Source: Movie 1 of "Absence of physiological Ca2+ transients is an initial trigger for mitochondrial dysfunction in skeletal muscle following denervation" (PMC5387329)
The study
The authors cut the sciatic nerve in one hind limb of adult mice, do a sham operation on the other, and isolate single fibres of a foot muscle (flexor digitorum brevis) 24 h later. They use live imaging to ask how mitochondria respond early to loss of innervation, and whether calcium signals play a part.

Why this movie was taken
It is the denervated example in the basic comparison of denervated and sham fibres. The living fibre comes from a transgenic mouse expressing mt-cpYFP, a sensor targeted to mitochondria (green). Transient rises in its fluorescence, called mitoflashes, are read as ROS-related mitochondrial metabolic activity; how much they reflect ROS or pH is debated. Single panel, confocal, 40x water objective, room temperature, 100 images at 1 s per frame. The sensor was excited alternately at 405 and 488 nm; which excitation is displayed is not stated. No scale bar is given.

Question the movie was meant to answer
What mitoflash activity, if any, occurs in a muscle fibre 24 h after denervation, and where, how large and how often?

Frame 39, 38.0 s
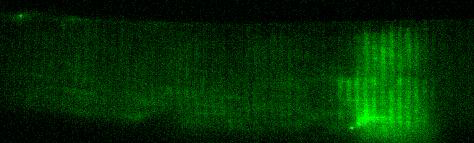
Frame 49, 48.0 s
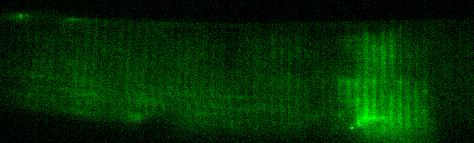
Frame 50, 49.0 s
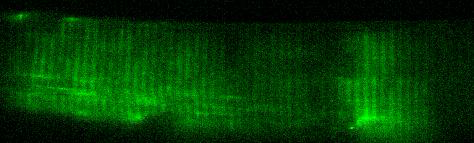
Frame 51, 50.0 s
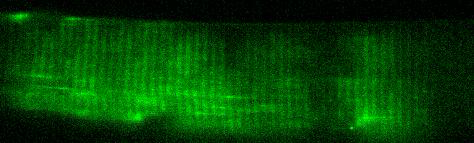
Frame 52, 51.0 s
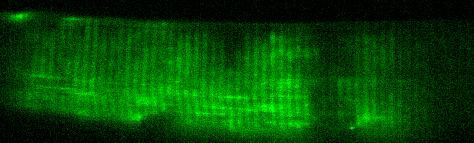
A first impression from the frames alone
A narrow segment never fires in a large event, and recovery in both groups moves toward it. Seen: the gap stays near its resting level through six large onsets, although mitochondria beside it rise two- to threefold with edges only about one striation wide. Recovery starts at the outer end of each group and moves inward, so in both groups the mitochondria nearest the gap tend to stay active longest, from opposite directions. Inference: the gap may hold depolarized, uncoupled or otherwise unresponsive mitochondria that act as a barrier, and something centred there (calcium, ROS or local substrate state) may prolong flashes in its neighbours. One testable guess is that it marks a specialised site such as the former endplate, since foot-muscle fibres usually carry their endplate around mid-length. No endplate marker is present.

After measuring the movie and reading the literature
A silent strip between two flashing muscle zones
In one muscle fibre cut off from its nerve, a strip three to four striations wide showed no clear mitochondrial flash in 100 seconds although flashes started right beside it four times, and flashes lasted longer towards it on one side but not consistently on the other.

What goes against the finding comes first. Only 4 of its 6 onsets happened beside the strip; the other two re-lit a region some 145 px away. Longer flashes nearer the strip hold in 1 of 2 groups. The tests that would show cause, a z-stack, a potential dye and an endplate marker, cannot be run on this file.

What is seen is still real. In one fibre, 24 h after nerve section, a strip three to four striations wide stays quiet between two groups that flash two- to threefold. It holds striated sensor signal at rest, about as bright as its neighbours. It brightens at most about 1.4-fold, and that light tapers smoothly from whichever neighbour is active. Its own striations stayed at 0.64-1.20 of rest in 18 of 18 central tests, against 1.40-2.66 in neighbours at their onsets. Two windows near its left rim gave 1.30 and 1.50, so a weak flash there is not excluded.

Recovery moves towards the strip in 4 of 4 clear fronts. In the right group active time rises towards the strip in 9 of 9 threshold-and-band tests; I had first called its inner part flat, which was wrong. In the left group active time climbs only to about 17 striations from the strip. Beyond that there is no consistent trend (correlations from -0.87 to +0.64), and this zone had not recovered when the film ended. The right group also borders quiet mitochondria on its far side, and recovery leaves those first. In movie 4, both fronts sweep along a group with no strip ahead. A strip that prolongs nearby flashes is therefore possible but unnecessary.

The best reading is a border between flash territories, with fronts that retreat along each territory independently (inference). A quiet strip between flashing patches also appears in the CsA movie, 1 of 4 others opened. Pouvreau's 2010 paper, the nearest I opened, describes fixed flash units with sharp borders amid quiescent mitochondria. What is left as new is small: a narrow quiet strip between two large groups in one denervated fibre, and sweeping recovery.

Source Fig. 1 B2/B3 shows the gap, and I found no comment on it in the text read. Figs 1-4 and Additional file 1 were opened. Why the strip is silent remains untested: defect, network break, focus, or chance within 100 s.

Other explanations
1. Fixed local defect (depolarised, uncoupled or already-opened mitochondria), about 13%. For: silent at 4 of 4 adjacent onsets and little raised at 0-11 s (striation 1.03-1.05 in the top and bottom central windows, 1.15 mid). Against: nothing specific. Untested: no potential dye in this fibre.
2. Out-of-plane, tilted or sensor-poor zone, about 10%. For: lower striation contrast than neighbours (top about 0.08 vs 0.12-0.15), and a possible rise at the left rim. Against: near-normal rest light, added light falls smoothly from the neighbours. Untested: no z-stack.
3. Something at the strip that prolongs neighbouring flashes, about 7%. For: 4 of 4 clear fronts and the right group's gradient. Against: no consistent gradient on the left; movie 4 fronts have no strip ahead; with two groups, both pointing inward has a chance of one in four (inference). The former-endplate version is under 2%: if the Fig. 1 bar applies, the strip is about 5-6 µm long (inference), while endplates are usually a few tens of µm and superficial (established knowledge). No endplate marker.
4. Display, drift or bleaching artefact, about 2%.

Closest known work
Nearest, opened: PMC2946926 (Pouvreau 2010, passages). Same: mouse muscle fibres; flash units with well-defined, stable boundaries, surrounded by quiescent mitochondria, repeating in identical shape; potential falls with most flashes. Different: units up to 18 µm2, innervated, pericam sensor. Left as new: a narrow quiet strip between two large groups, and recovery that sweeps along a group; neither was in the passages read.
PMC8304904 (2021, passages opened): says flashes in denervated or ALS fibres can cover large areas, even the whole fibre diameter. No silent strip or recovery front in the passages read.
PMC2813265 and PMC7519669 (openings only): heart models of ROS-induced ROS release spreading between neighbours; leads only.
PMC3855744 (opening only): mitochondrial dynamics in ALS muscle; lead only.
Recalled work on segmented muscle mitochondrial networks and on local mitochondrial defects near ALS endplates was searched for and not found in the open set, so it is not excluded.

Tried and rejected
Six onsets as six tests of the strip: rejected, 4 of 6 were adjacent. Flat active time beside the strip on the right: my own earlier reading, withdrawn after the threshold test. Gradient beside the strip on the left: inconsistent sign. Leaked light as the main source of the strip's rise: accepted for the central windows, not settled at the left rim. Rest brightness as the cause of silence: not supported. Sham movie as a test of gaps: unusable, about 6% of pixels ever active. Movie 5: mostly slow decay and edge change, no clear fronts.

